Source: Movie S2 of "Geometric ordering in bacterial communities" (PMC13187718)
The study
The authors inoculate bacteria at chosen positions on agar or liquid surfaces, film the populations over time, and compare their layout with simple computer simulations. They also analyse images of bacteria in the zebrafish gut.

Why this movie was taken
It is the biofilm experiment, using bacteria without swimming motility. Two Vibrio cholerae motility mutants (ΔpomAB, from strain ZWU0020), TW402 (constitutive dTomato, red) and TW421 (constitutive sfGFP, green), were inoculated with pins or needles in a hexagonal arrangement on liquid LB containing 0.05% methylcellulose and 0.2% hydroxyethyl agarose, which mimics properties of mucus. Single panel, top view of a dish at 37 °C. The frames appear to be colour flatbed-scanner images; reddish and yellow-green areas presumably correspond to the two strains. Images every 30 min for 88 h (177 frames); no printed clock. Scale bar stated as 1 cm; inoculum spacing is given as 5.5 mm in the apparently matching figure (5.5 or 6 mm in the methods), so the scale is somewhat unsure.

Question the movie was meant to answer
How do neighbouring populations of non-motile bacteria occupy the liquid surface over time, and what form do they take?

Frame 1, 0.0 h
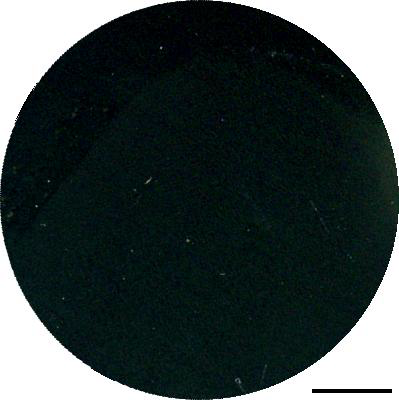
The two Vibrio cholerae strains, one making dTomato and one sfGFP, have been placed as small founding populations in a hexagonal array on a viscous, mucus-like broth. Both lack PomA and PomB, the membrane proteins that let sodium ions through and turn that flow into torque on the single polar flagellum. These cells can therefore build a flagellum but not swim with it. A population can spread only as its cells divide and push each other outward, or as the fluid carries them, while the polymers in the broth slow mixing. V. cholerae is also known to form pellicles, floating biofilms held together by matrix polysaccharide and proteins, at the air-liquid interface, where oxygen is plentiful. Because the fluorescent proteins are constitutive, they mark ancestry rather than a change in cell state. The experiment asks whether neighbours meet and keep separate territories, or mix, and what form they take.

At 0 h the bacteria are too few to detect: the broth is uniformly dark, with no regular array of patches and neither marker evident. The few scattered specks do not follow a hexagonal layout, so they are probably debris, not founders. The cells are presumably adjusting to fresh medium or beginning to divide, which this frame cannot resolve.

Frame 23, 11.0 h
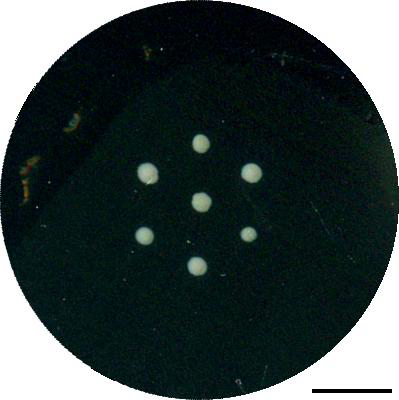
Each of the seven founding populations has divided into a dense, rounded colony that holds its inoculation site. Five are detectable at 3.5 h and all seven by 5 h; the specks noted earlier did not grow, confirming they were not founders. Sharp edges and the absence of haze between colonies suggest that cells are held together, probably by biofilm matrix, and spread mainly as growth pushes the rim outward.

From 5.5 to 11 h the colonies roughly double in diameter at a nearly steady rate. That is only about two doublings of area, far slower than *V. cholerae* usually divides in warm LB, so many cells are probably adding thickness or growing slowly for lack of oxygen or nutrients. The lower right colony, the last to appear, stays smallest, probably because it began with fewer cells. The lower left one, almost as late, has drawn level with the upper colony, one of the first, so a late start does not fix a colony's size. The central colony keeps pace with the outer ones, so its neighbours are not visibly limiting it yet. Scattered light from dense cells largely masks dTomato and sfGFP; only a very slight difference in tint between the strains has emerged by 11 h.

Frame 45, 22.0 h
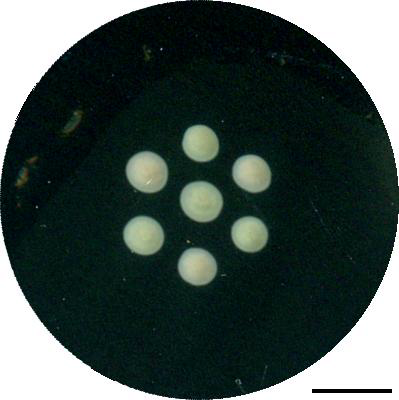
Each population is still a single expanding disc, and the strains can now be told apart: the dTomato strain forms three alternating outer colonies, and the sfGFP strain forms the other three and the centre. The slight difference in tint seen at 11 h grows through about 17 h, probably as fluorescent protein accumulates in thicker colonies, and then holds. Each disc keeps one tint, so no mixing is detectable.

Colony diameter again roughly doubles, to about 5-6 mm by the uncertain scale bar, but over 11 h rather than 5.5 h. The rim therefore advances at a nearly steady speed, perhaps slightly faster late on. Exponential growth throughout would accelerate much more, so growth that spreads the colony is probably concentrated near the nutrient-rich margin. Paler rims and faint concentric bands suggest differences in thickness or density, while lobed outlines become smoother.

The surrounded central colony is now among the largest. Shared nutrient depletion is not visibly slowing it, and clear broth still separates all neighbours.

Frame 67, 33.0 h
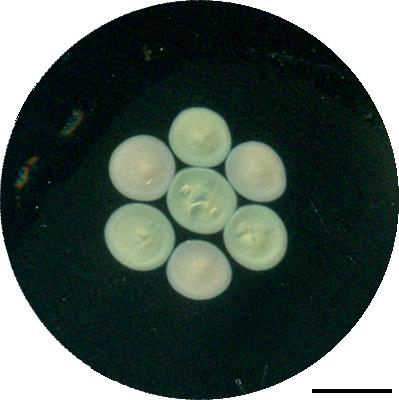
The populations have turned from separate discs into a close-packed cluster, and the sfGFP biofilms have begun to buckle. The central sfGFP colony folds first, around 27.5 h, about three hours before any neighbour touches it, so direct contact cannot be the trigger. In other *V. cholerae* pellicles, growth-driven compression wrinkles the sheet once it fills its well and meets the wall (PMC8157956). Here the compression probably arises inside the disc, where matrix-bound cells keep growing in a cohesive sheet that cannot spread fast enough. Folds then appear in the two lower sfGFP discs at about 31.5-32.5 h, while similarly large dTomato discs stay smooth, suggesting a strain difference in matrix, thickness or stiffness.

Diameters grow roughly 1.6-fold, slightly faster than before. The central colony expands about evenly, but each outer colony's inward margin advances about half as far as its outward one. The inward margins slow only a little, while the outward ones speed up, so either the floating discs are displaced outward or the side facing open broth grows faster. Contact begins at about 31 h, and by 33 h the centre meets four of its six neighbours and several outer discs meet each other. Their edges remain distinct, with no visible mixing and pockets of broth between them.

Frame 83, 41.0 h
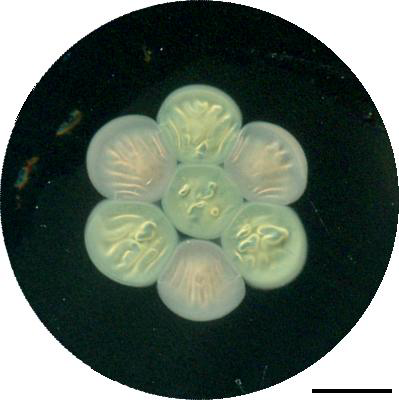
The growing biofilms now press on one another, and this contact appears to direct their buckling. The centre meets its last two neighbours, the lower left sfGFP and bottom dTomato discs, at about 38-40 h. Touching margins flatten, the central sfGFP colony becomes polygonal, and the broth pockets shrink to small gaps. The upper sfGFP disc wrinkles from about 33.5 h; the dTomato discs follow, the upper left one by about 37 h and the others by 38.5-39.5 h. Many new ridges run alongside contacts with lateral neighbours and fan toward the open broth. Because a sheet folds across its direction of compression, this pattern suggests sideways squeezing, whereas the free outer rims stay smooth. Since dTomato biofilms also wrinkle, the strain difference proposed earlier may be only in when folding begins.

Expansion becomes strongly one-sided: outer margins advance about 2.5-3 mm by the uncertain scale, while inward margins stall or are pushed back. The central colony widens only modestly and gains few new folds, probably because encircled cells are short of nutrients as well as space. Neighbouring rims may overlap narrowly, but the strains still hold separate territories.

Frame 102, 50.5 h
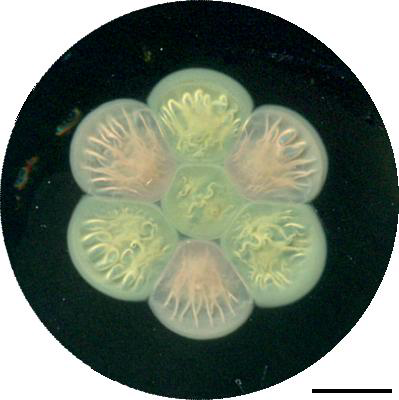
The outer biofilms keep growing into open broth, while buckling in the crowded interior develops from broad undulations into narrow, crowded ridges. The six outer margins advance about 2-2.6 mm by the uncertain scale, somewhat more slowly than before, perhaps as nutrients run down. The central sfGFP colony barely widens and its older folds soften without clear new ones, consistent with its growth having nearly stopped. Flattened contacts turn the outer discs into wedges.

dTomato ridges lengthen outward, sharpen and fork, leaving a smooth, younger rim. This probably reflects continued compression of a cohesive sheet, with slopes folding together as in other pellicles. In the lower right sfGFP biofilm, large loops persist until about 47.5 h, then collapse into tighter folds.

The upper sfGFP biofilm, which wrinkled late, fans outward like its dTomato neighbours, whereas the earlier-folding lower sfGFP discs retain more tangled folds. Ridge layout therefore seems to depend less on strain than on whether folding began before neighbours had hemmed the disc in. Territories remain separate, with tiny broth gaps around the centre.

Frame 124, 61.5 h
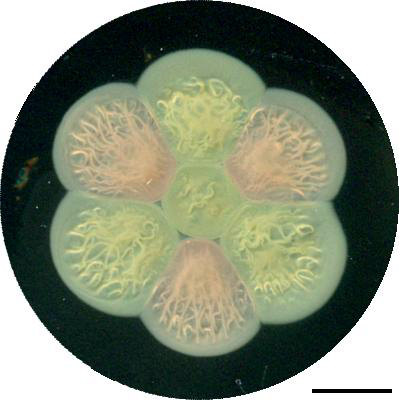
The outer biofilms are still spreading into open broth while their older interiors crumple further. Their six free margins advance about 2-2.4 mm by the uncertain scale, a little more slowly per hour than before. Smooth rim widens outside the ridges in most of them, so buckling lags behind the growing edge; probably the youngest sheet can still relieve stress by spreading.

Behind that rim, long radial ridges fork, bend and join into a network. In the upper right dTomato biofilm, large loops collapse between about 52.5 and 56 h, then shorter, curved folds fill in. Bending along the ridges suggests compression now acts radially as well as sideways; in other *V. cholerae* pellicles, curved ridges likewise form across the first wrinkles (PMC8157956). The upper sfGFP fan also becomes a tangle, so fanning may be an early stage, which weakens my earlier link between ridge layout and the order of folding and contact.

The central sfGFP colony keeps its size and almost all its folds, consistent with stalled growth. Borders between outer neighbours lengthen outward as both sides grow, without visible mixing.

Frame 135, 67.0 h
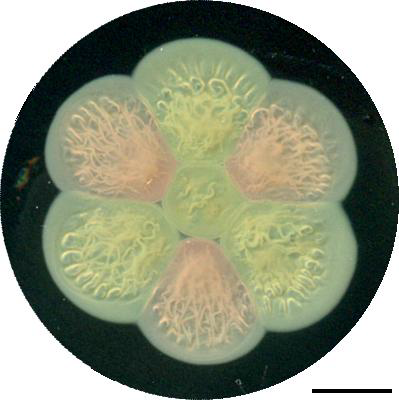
The outer biofilms are starting a new round of buckling in younger sheet that had stayed smooth. In the upper sfGFP biofilm, faint ridges emerge outside the old tangle from about 62.5-63.5 h, first on the side facing the upper right dTomato biofilm, and span much of the arc by about 65-66 h. They sharpen and lengthen outward into a fairly evenly spaced radial fan. Similar faint ridges begin in the upper right dTomato rim by 66-67 h, and the lower right sfGFP folds extend outward. The smooth rim I described earlier was therefore only a temporary refuge from buckling.

Radial ridges imply compression around the circumference. Lateral neighbours probably contribute, as the start on one side hints, but a rim that gains perimeter faster than the stiff older sheet inside it could buckle the same way.

Free margins advance about 1-1.5 mm by the uncertain scale, about as fast per hour as before, so nutrient loss is not visibly slowing the edge further. The central sfGFP colony and its folds remain essentially unchanged, and strain territories stay separate.

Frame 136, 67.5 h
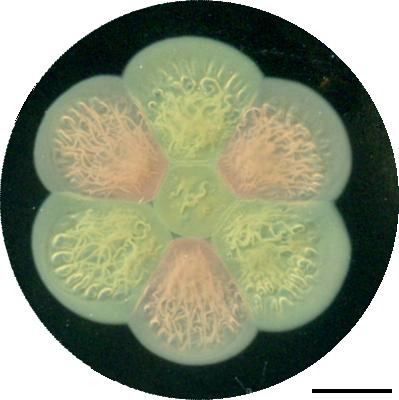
The seven biofilms jump together by about 1 mm toward the upper left dTomato and lower left sfGFP biofilms within 30 min, most probably because the dish was disturbed. Scratches and specks that had held still since the start also shift, by roughly half a millimetre to two millimetres, and reflections change in the same frame. These cells cannot swim, and rim growth adds only about 0.1 mm in this time. The landmarks do not all move alike, so the dish or its lid probably turned slightly; how far the floating raft also slid over the broth cannot be separated from that.

Every border, the small broth gaps and individual folds keep their arrangement, and distances between the biofilms change by less than about 1%. The raft therefore came through the disturbance without tearing. That fits cohesive, touching sheets but does not show that neighbours are bonded, because a moved dish would also carry loose discs along. For the same reason, the jump neither supports nor weakens the outward displacement proposed earlier for the one-sided expansion.

No new buckling is clear.

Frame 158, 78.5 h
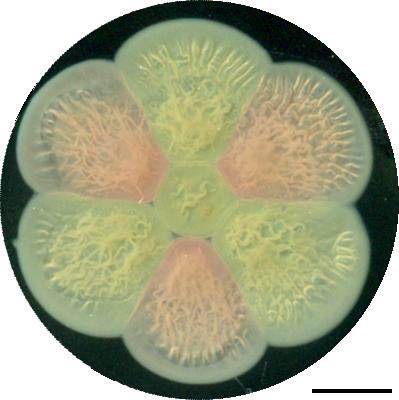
The second round of buckling has spread to all six outer biofilms, so both strains repeat the same cycle: smooth new sheet forms, then folds. The upper sfGFP and upper right dTomato fans sharpen first. In the lower right sfGFP biofilm, faint ridges appear by about 71 h as an isolated patch within smooth rim, then strengthen and nearly join the older folds by 78.5 h. The two left biofilms and the bottom dTomato follow, mainly after 75 h. That patch starts apart from both the old folds and the lateral borders, which favours compression generated within the rim, probably by growth outpacing the stiffer sheet inside, over squeezing by neighbours alone.

Meanwhile, the upper sfGFP loops collapse into tangle, and stronger dTomato tint extends outward, probably as that sheet thickens. Free margins advance about 2-2.6 mm by the uncertain scale, with no clear slowdown, so the disturbance of the dish did not visibly disrupt growth. The floating raft settles back by about 0.1 mm by 68 h and then holds position, and strain borders lengthen without visible mixing.

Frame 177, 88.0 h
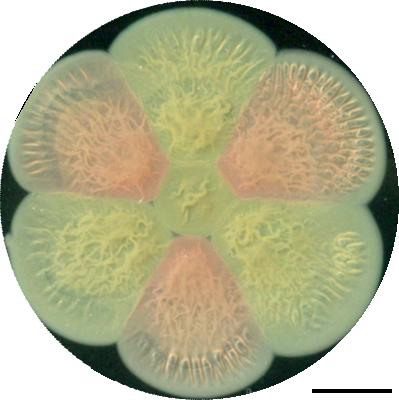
The outer biofilms keep turning new sheet into folds, and the second round of buckling matures in both strains. In the upper left dTomato biofilm, short radial ridges sharpen first near the lower left sfGFP neighbour, at about 79-81 h, then spread around the rim into a near-complete arc by about 84.5 h. Much of the arc is still set off from the old tangle by a band of smoother sheet. The bottom dTomato rim develops a similar row outside its older loops. The band supports compression arising within the rim itself, though the start beside a neighbour means sideways squeezing may contribute. In the upper right dTomato biofilm, the fan's inner ends bend into a fine network while its outer ends close into narrow loops; stronger dTomato tint there probably reflects folding and thickening. Some sfGFP ridges soften instead.

Free margins advance about 1-1.8 mm by the uncertain scale where they can still be followed, slower per hour than before. Nutrient depletion is possible. The left margins run out of the visible circle, which did not move with the dish when it was disturbed and so is probably a crop of the image rather than the dish wall.

The central sfGFP colony remains stalled. After 88 h, the non-motile populations are seven cohesive biofilms, the outer ones wedge-shaped, with separate territories and no visible mixing.

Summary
Two *V. cholerae* strains without flagellar motor proteins spread across the broth surface by growth, probably as matrix-bound pellicles that stretch, press together and buckle. Seven colonies are detectable by 5 h. They expand as discs with nearly steady rim advance, and a tint difference between dTomato and sfGFP, barely detectable at 11 h, is full by about 17 h. The central sfGFP colony folds around 27.5 h, before contact, probably because growth compresses a cohesive sheet. Neighbours begin to touch around 31 h, and the centre meets the last of them at about 40 h. By 41 h contacts have flattened, inward margins have stalled and both strains wrinkle.

The central colony then stays nearly the same size, while the outer six grow into open broth and become wedges. Their ridges fork and crumple into tangles by 61.5 h. From about 62.5 h a second set of radial ridges forms in younger rim, and it reaches all six by 78.5 h. At 67.5 h the whole raft jumps about 1 mm, but scratches and specks move in the same frame, so the dish was probably disturbed. By 88 h the left biofilms run out of view, still in separate territories.

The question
Non-motile neighbours occupy the surface as cohesive, wrinkled biofilms that meet and keep separate territories. The discs at 33 h become flattened at their contacts by 50.5 h, and by 88 h nearly straight borders divide a central polygon from six wedges. These borders lie close to the lines midway between founding sites, as expected if neighbours advance equally and stop where they meet. In other pellicles, labelled *V. cholerae* microcolonies also stay segregated through wrinkling (PMC8157956).

The movie answers clearly for overall layout and form, but only partly for mixing and cause. Top views could hide narrow overlap, and the shared sfGFP marker cannot reveal exchange between the centre and its sfGFP neighbours. Matrix and cell movements are not seen, and this is one dish without a motile control. A companion film of *V. cholerae* on 0.2% agar shows unwrinkled, hazier populations meeting along straight borders within 14 h, but its medium differs too. By the printed bar the founding sites lie 7-8 mm apart, not 5.5-6 mm, so lengths here may be about a quarter too large.

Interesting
1. Buckling repeats. At 88 h a band of smoother sheet separates much of the left dTomato biofilm's old tangle from its new ridges. Probably rim growth outpaces the stiffer interior; this is moderately certain, because some new ridges start beside a neighbour. Cutting rims to see whether ridges relax, and growing matrix-deficient (Δ*vpsL*) colonies, would test this.

2. The central colony nearly stops widening after about 41 h, and keeps its folds after about 61 h. The stall is clear, but its cause is not: confinement, or loss of nutrients or oxygen, could explain it. Removing one neighbour, adding fresh medium beneath, or using growth-rate reporters could separate these.

3. The central colony buckles about three hours before anything touches it, whereas other *V. cholerae* pellicles wrinkle once they fill their well (PMC8157956). The order is clear; internal compression as the cause is probable. dTomato discs of similar size fold hours later. Growing isolated discs of each strain, and swapping the markers between positions, would separate the effects of strain, thickness and crowding.

